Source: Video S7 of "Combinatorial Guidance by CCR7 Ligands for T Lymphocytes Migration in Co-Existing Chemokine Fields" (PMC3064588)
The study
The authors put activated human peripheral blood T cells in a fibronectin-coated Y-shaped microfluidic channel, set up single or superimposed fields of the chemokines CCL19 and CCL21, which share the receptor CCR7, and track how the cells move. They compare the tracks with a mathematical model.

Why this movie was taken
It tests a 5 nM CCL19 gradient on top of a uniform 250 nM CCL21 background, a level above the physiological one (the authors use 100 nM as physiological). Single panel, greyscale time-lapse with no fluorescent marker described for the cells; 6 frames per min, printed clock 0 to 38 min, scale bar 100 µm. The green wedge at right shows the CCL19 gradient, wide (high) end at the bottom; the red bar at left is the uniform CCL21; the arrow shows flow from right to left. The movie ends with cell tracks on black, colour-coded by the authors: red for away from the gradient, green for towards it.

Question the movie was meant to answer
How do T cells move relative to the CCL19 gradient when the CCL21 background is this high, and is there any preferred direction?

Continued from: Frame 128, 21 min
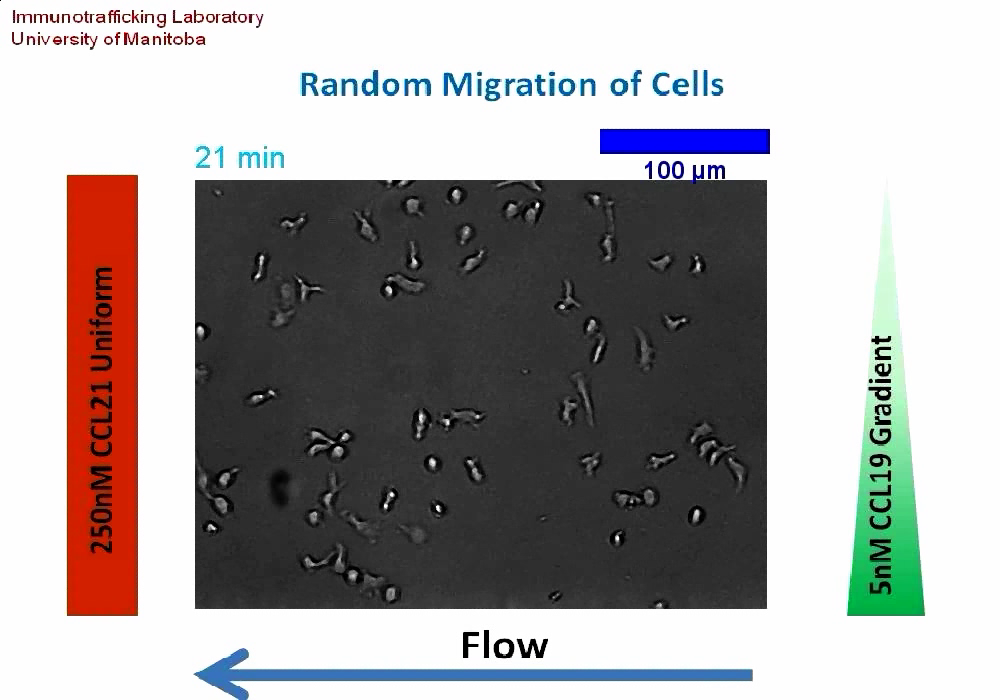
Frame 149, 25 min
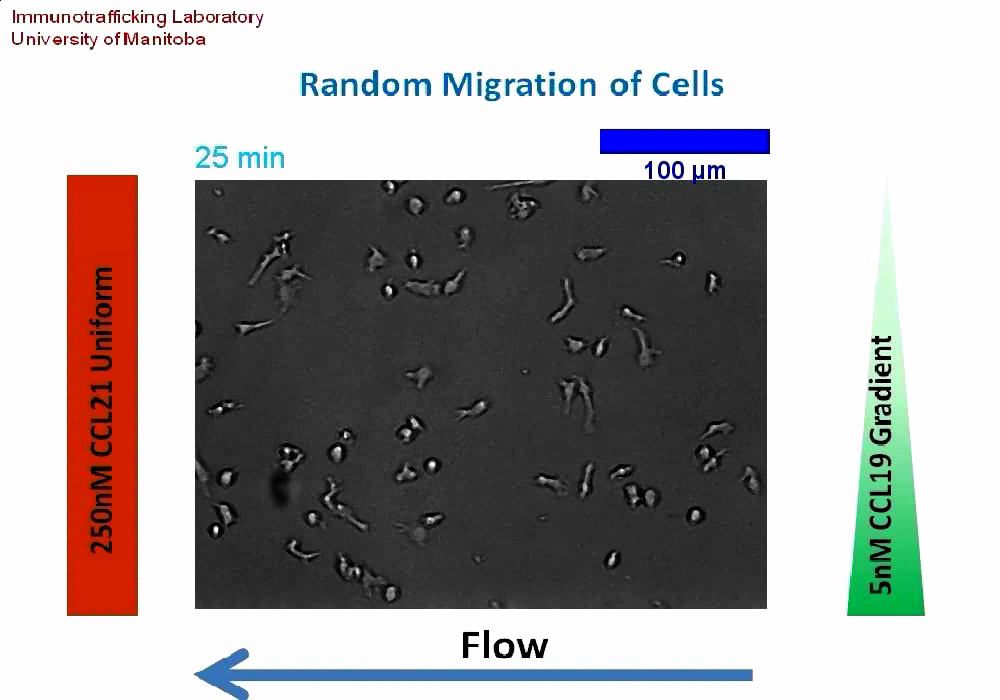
The T cells still migrate vigorously, but their headings diverge even between nearby cells. The fastest clear mover, in the high-CCL19 half, crawls about 42 µm almost straight upstream, near 12 µm/min, so its forward traction must resist the flow. Downstream of its starting point, a compact cell instead heads toward low CCL19, covering about 19 µm. The mid-gradient cell I have followed keeps going downstream and slightly toward CCL19, about 23 µm.

Motion is also intermittent. A compact central cell covers most of its 27 µm toward low CCL19 in little over a minute, then stops and spreads into several prongs. A single front probably gave way to competing ones. The fast upstream mover forks too, part way along, yet recovers a single axis without stopping.

Contacts form and break: a downstream high-CCL19 cluster splits in two, while two low-CCL19 cells join end to end. Contact therefore redirects or holds some cells, but no common compass emerges, which still fits poor CCR7 contrast. The long central cell remains anchored.

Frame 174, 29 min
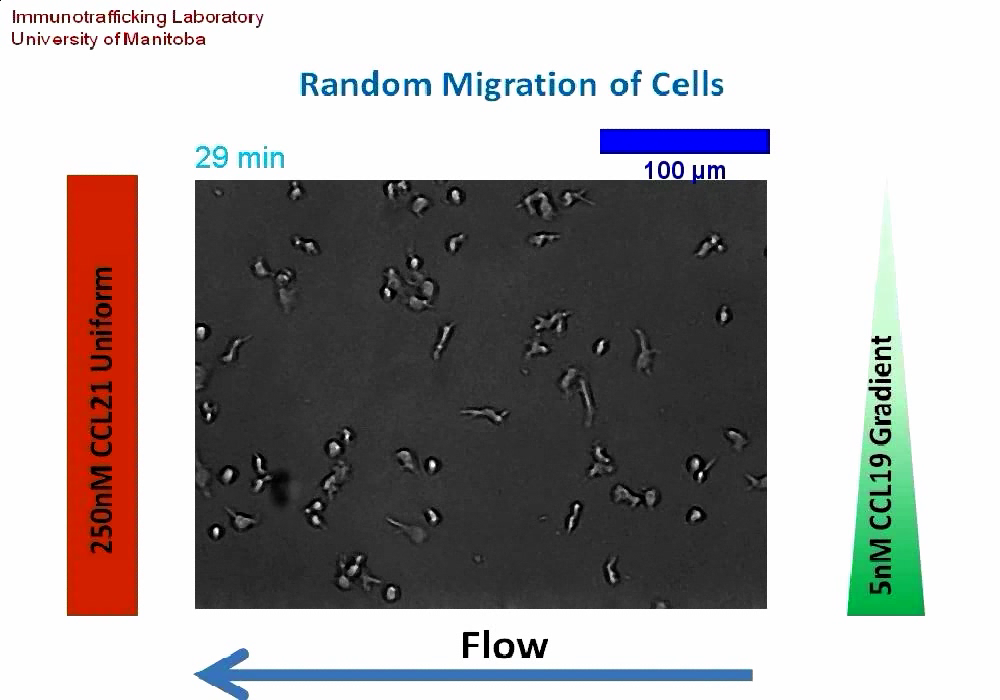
The T cells remain motile without a shared heading, and competing protrusions can still resolve into one axis. The compact central cell that stopped and spread several prongs draws them in, elongates and resumes crawling about 25 µm toward low CCL19 and upstream. One front probably won by actin feedback while myosin retracted the rest, so its pause was a reset rather than an arrest.

Others go elsewhere. A tailed cell near the downstream edge covers about 18 µm downstream and toward high CCL19, while an upstream, low-CCL19 cell moves about 28 µm mostly downstream. Contacts also keep changing: the end-to-end low-CCL19 pair bunches into a clump with its neighbours, whereas the group nearer the downstream edge breaks apart.

Many compact, bright cells, by contrast, have hardly moved. They are probably poorly spread or unpolarized, so motility differs among cells under the same CCL21 background. The active cells' mixed headings still fit weak CCR7 contrast. The long central cell stays anchored.

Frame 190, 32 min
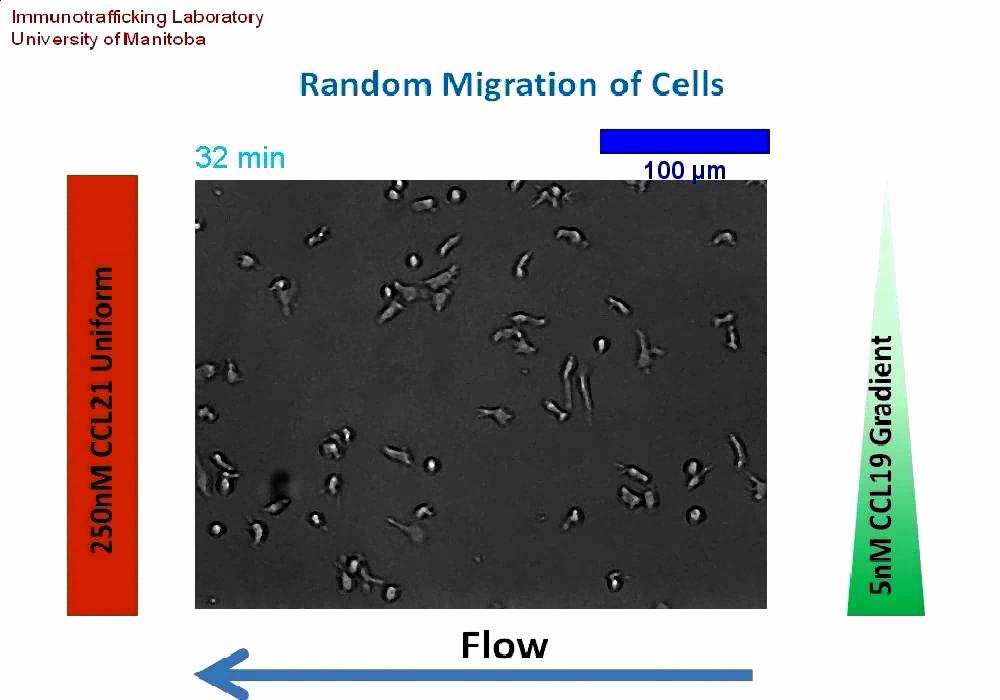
The T cells keep redirecting one another by contact without sharing a heading. The low-CCL19 clump opens into a fan: one member stretches upstream, while another crawls about 19 µm, mostly downstream. A cell from mid-gradient meanwhile travels about 24 µm toward low CCL19, slows as it reaches the clump, and stays beside it. It probably stalled on contact rather than at a chemokine cue.

Two low-CCL19 neighbours move the other way, about 20 and 27 µm. Both gain on CCL19, but one drifts downstream and one upstream, so only part of their motion agrees. In the downstream, high-CCL19 half, cells line up end to end and the chain then breaks, sending one about 24 µm almost straight downstream.

Polarity is also lost: two rods near the high-CCL19 end round up, probably as their actin fronts collapse. Motility stays intermittent, and the mixed headings still fit poor CCR7 contrast, though weak bias remains possible. The long central cell is still anchored.

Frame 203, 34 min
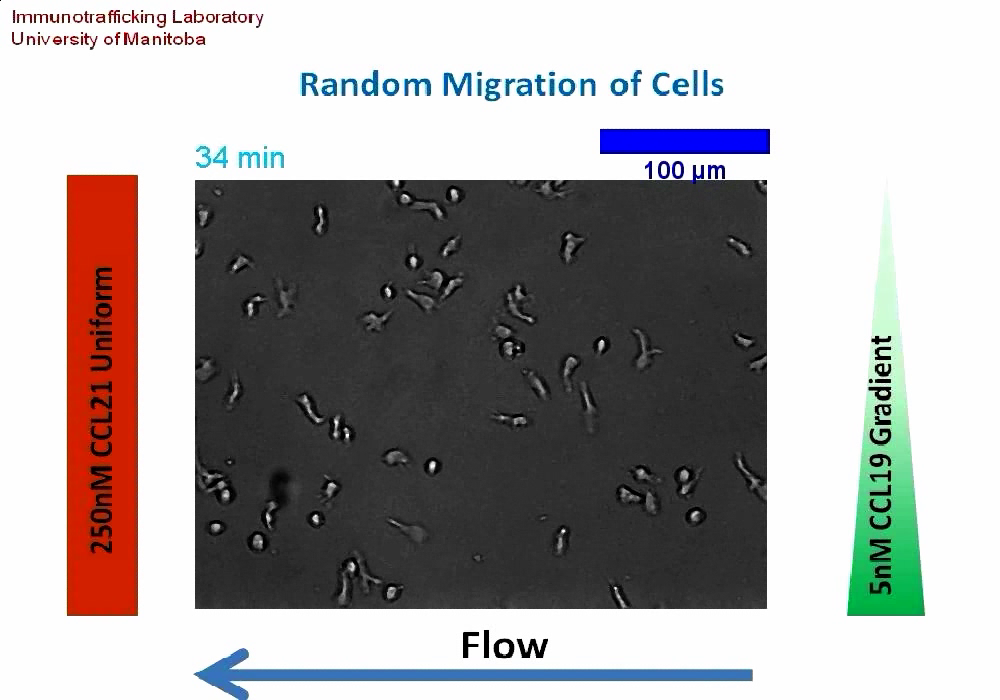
The T cells still trade contact for crawling, and cells that leave a clump do not leave in a common direction. From a cluster in the downstream, high-CCL19 half, one member stretches into a rod and crawls about 25 µm downstream and toward low CCL19, while two compact partners stay close together. In the downstream, low-CCL19 area, a compact cell first draws out against a flat neighbour, then pulls free by about 20 µm, mostly downstream. Probably an actin front outpulls the cell-cell contact, and myosin then retracts the trailing end.

The central cells diverge too. One leaves the long cells and travels about 18 µm toward low CCL19 and downstream, whereas another moves about 17 µm toward high CCL19 until it meets a neighbour. Upstream, several high-CCL19 cells gain 10-16 µm on CCL19. That local agreement could be weak chemotaxis, but simultaneous opposite moves fit chance better, with motility intact and little directional CCR7 signal.

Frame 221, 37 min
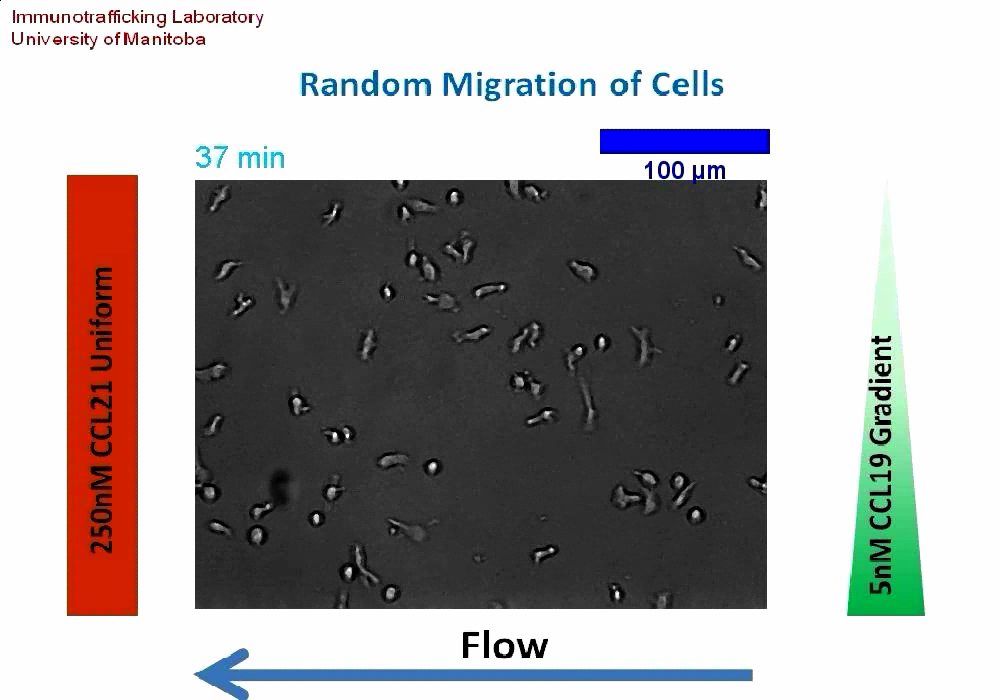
The T cells keep crawling to the end without a common compass. The crowded central group loosens in several directions: two members crawl roughly 10 and 20 µm downstream, while another gains about 15 µm on CCL19. Just outside it, a tailed cell travels steadily upstream for about 18 µm, so its traction must overcome the flow.

A pronged cell in the low-CCL19 half first waits, then resolves into one axis and moves about 15 µm toward high CCL19, mostly within a minute. One actin front probably suppressed its rivals. Conversely, a rod in the downstream, high-CCL19 half shortens and becomes compact, probably through myosin contraction as its front weakens.

More of the clear gradient-axis moves in this interval point toward CCL19, but the lean has flipped before and several fast cells simply follow the flow axis. Overall, intact motility with little usable CCR7 contrast remains the better reading; only the pooled tracks can exclude a small bias.

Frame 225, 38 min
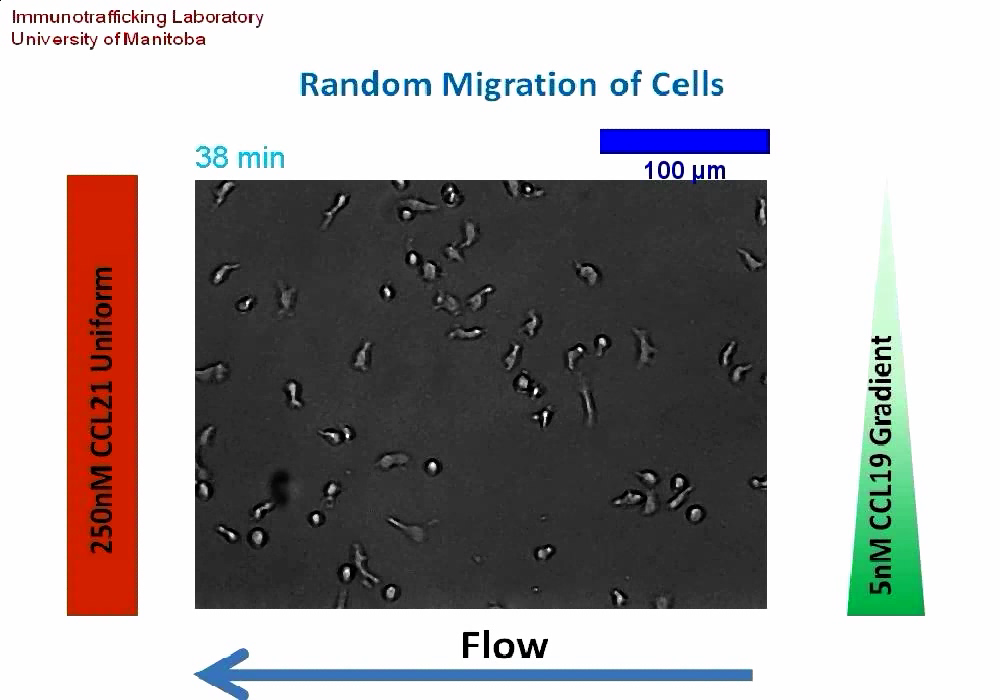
Over this last interval, under a minute, the T cells mainly reshape and separate from neighbours, still without a shared heading. Near the centre, two touching cells part along the gradient: one moves roughly 9 µm toward high CCL19 and its partner about 5 µm the opposite way. A second touching pair, in the low-CCL19 half, also opens a gap. Neighbours at almost the same CCL19 level thus still polarize oppositely.

Polarity is gained and lost side by side. A compact cell near the low-CCL19 end stretches into a rod over 20 µm long, and another in the downstream half elongates toward low CCL19. Meanwhile a downstream, low-CCL19 rod and one near the high-CCL19 end round up, probably as myosin tension overtakes a fading actin front.

The long central cell's low-CCL19 end thins and fades over about 5 µm while its body holds position, so rear-like adhesions there are probably starting to yield, though the cell remains anchored. The cells end motile and divided, as expected if CCR7 gets too little contrast from 5 nM CCL19 to set a common front; the tracks must test for a small bias.

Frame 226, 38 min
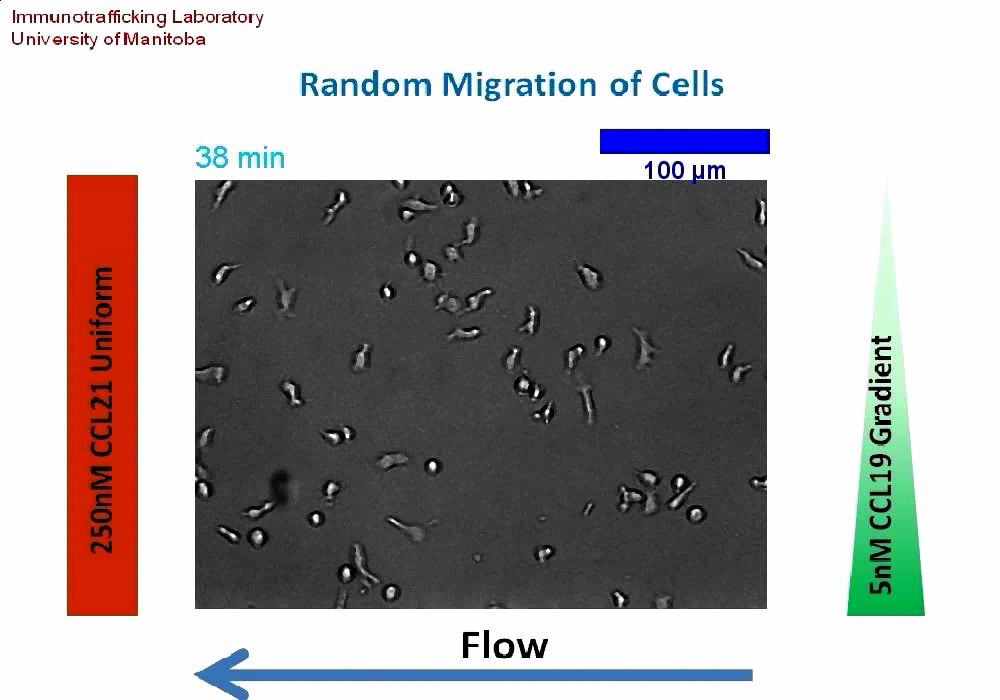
The T cells spend this very short interval, about 10 s, reshaping their fronts and rears, with almost no net travel. In the upstream, high-CCL19 cluster, an elongated cell widens at its downstream end into a forked shape, as if rival actin fronts have reopened there. Near mid-gradient, another stretches along the gradient with a forked end toward high CCL19, while a low-CCL19 cell tapers into a tail behind a body shifted about 2 µm toward CCL19. These shape changes are too small and too early to count as chemotaxis.

The long central cell holds both ends: its faint low-CCL19 tip is still there and its high-CCL19 end has not moved, so it stays anchored.

A small rod appears in empty space in the high-CCL19 half, too abruptly to have crawled there, so flow probably delivered it. Nothing here changes the reading of active motility with little directional CCR7 signal.

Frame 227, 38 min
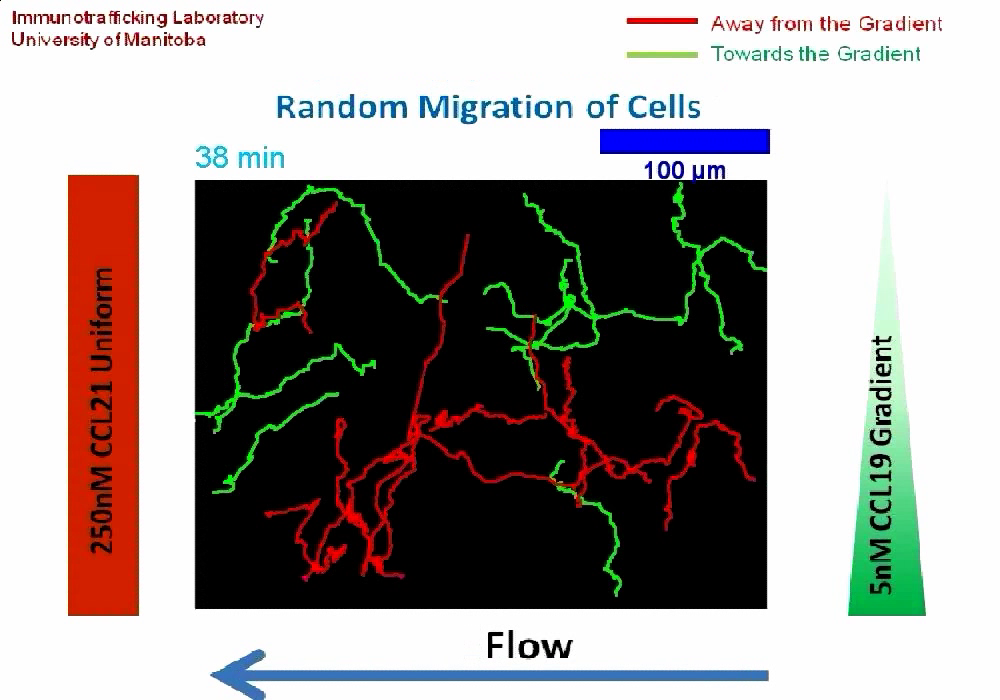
Summed over 38 min, the tracked T cells migrated actively but divided in direction, with a little over half of the drawn path length in the authors' away class. Straight runs alternate with bends and dense knots, as expected if actin fronts persist for minutes, then stall and re-form. One away-class path runs more than 100 µm toward low CCL19, so motility itself is not suppressed. This supports little net guidance through CCR7. The cause is open: the study's 5 nM CCL19 gradient without CCL21 is also labelled random, whereas the same gradient over 100 nM CCL21 is labelled repulsive. Probably 250 nM CCL21 competes CCL19 off the receptors and so removes that repulsion.

The two classes are partly sorted by position, which qualifies my picture of headings mixed everywhere: about three quarters of path length in the low-CCL19 half is toward-class, and only about 15% in the high half. Edge sampling should give this sorting in the CCL19-only movie too, yet there the shares are similar in both halves. Here, counting every isolated crawling cell, the high-half cells show no lean away, so the choice of tracked cells probably contributes.

Crossing paths, unmarked starts and untracked compact cells prevent a reliable count, so this display alone cannot exclude a small bias.

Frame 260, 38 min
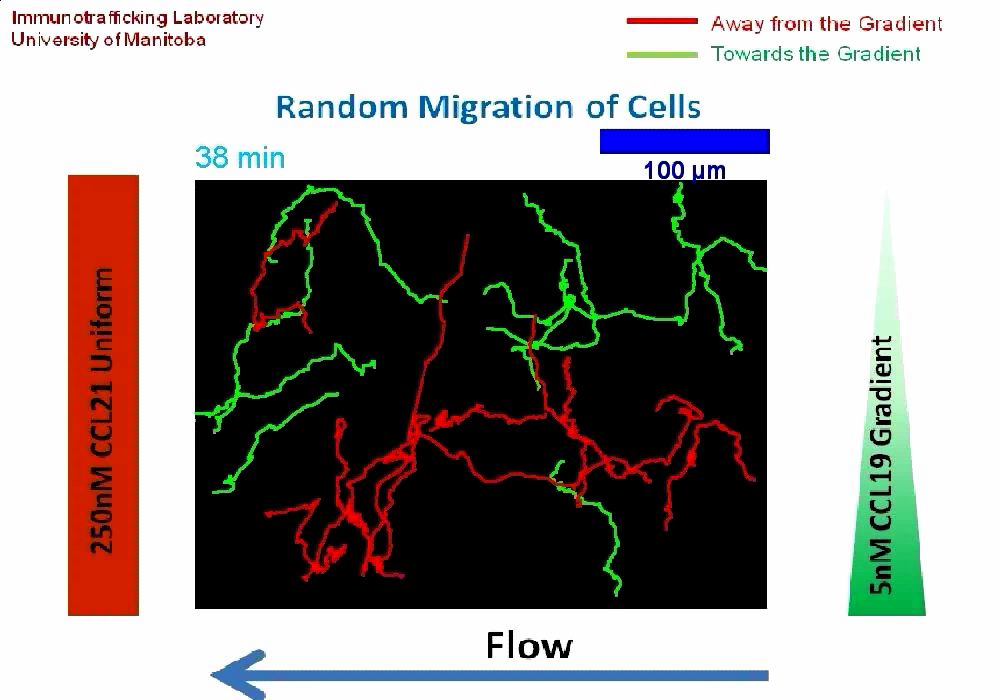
The T cells' migration record does not change over this interval: the tracks are a finished summary of the same 38 min, so no new movement, turning or change in CCR7 response can be read from them.

The colour classes show only the sign of each cell's displacement along the gradient, not its strength. Several paths run mostly along the flow axis yet still count as toward or away, so a cell that barely gained or lost CCL19 looks as decided as one that crossed much of the field. Having both classes well represented therefore fits motile cells with little shared guidance, either because CCL21 leaves CCR7 little usable CCL19 contrast or because 5 nM CCL19 is too weak a cue by itself. Either receptor explanation remains an inference, since the movie measures neither CCR7 occupancy nor its desensitization. Testing for a small bias would need the net displacement of each cell, pooled across the population.

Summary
Activated T cells crawl on fibronectin by pushing out an actin-rich front, gripping probably through β1 integrins, and retracting the rear with myosin. CCR7 can bias where the front forms if it senses a ligand difference across the cell. At 0 min many cells were already polarized, but during the first minute they mostly remodelled protrusions in place. By 3 min some travelled 15-20 µm, and from about 17 to 25 min the fastest reached roughly 10-12 µm/min, some against the flow. Individual fronts lasted for minutes, then stalled, split or re-formed, and contacts with neighbours held or released cells. Headings stayed divided along the gradient. Some compact cells and a long central cell hardly moved in 38 min. Uniform CCL21 probably occupies most CCR7, leaving 5 nM CCL19 little usable contrast, but the movie does not measure this.

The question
T cells migrate actively but show no consistent shared preference for or against the 5 nM CCL19 gradient, which supports the authors' "random" label. Different counts disagree in sign: isolated crawling cells lean slightly toward CCL19 (net gain about 15% of the distance covered, resampled range 1-28%), while a little over half of the authors' drawn path length is away-class, and cell material shifts slightly toward the low-CCL19 half. A small bias therefore remains possible, but none is established. The comparison movies narrow the cause. Without CCL21, the same gradient is also labelled random, and its cells show no lean when counted the same way. Over 100 nM CCL21 it is labelled repulsive. So high CCL21 probably removes a repulsion seen at 100 nM rather than an attraction. One guess is that CCL19, which internalizes CCR7 strongly in T cells while CCL21 does so little (PMC13590099), weakens CCL21 signalling on the high-CCL19 side, and that 250 nM CCL21 outcompetes it.

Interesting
1. Track direction partly sorts by position: most toward-class path lies in the low-CCL19 half and most away-class path in the high half. The CCL19-only movie lacks this sorting, and here isolated high-half cells show no lean away when all are counted, so the choice of tracked cells may contribute. The pattern in the drawn tracks is clear, its cause is not. Track every cell, reverse the gradient, and compare with uniform CCL19.

2. Motility is uneven under one CCL21 background. A round cell in the upstream, high-CCL19 half and the long central cell hold position for 38 min while another cell travels more than 100 µm. They may differ in activation, integrin release or CCR7 level. I am confident of the immobility, but not the cause. Image CCR7 and active β1 integrin, and test whether integrin blockade frees the stretched cell.

3. Several cells crawl steadily upstream, but others go as far downstream, and the isolated cells show no clear net flow-axis bias. In other work, T cells go upstream on ICAM-1 through LFA-1 and downstream on VCAM-1 alone (PMC6527389). Here upstream travel is probably random crawling strong enough to resist flow. Vary or reverse the flow without chemokine gradients, with LFA-1 or β1 blocked.

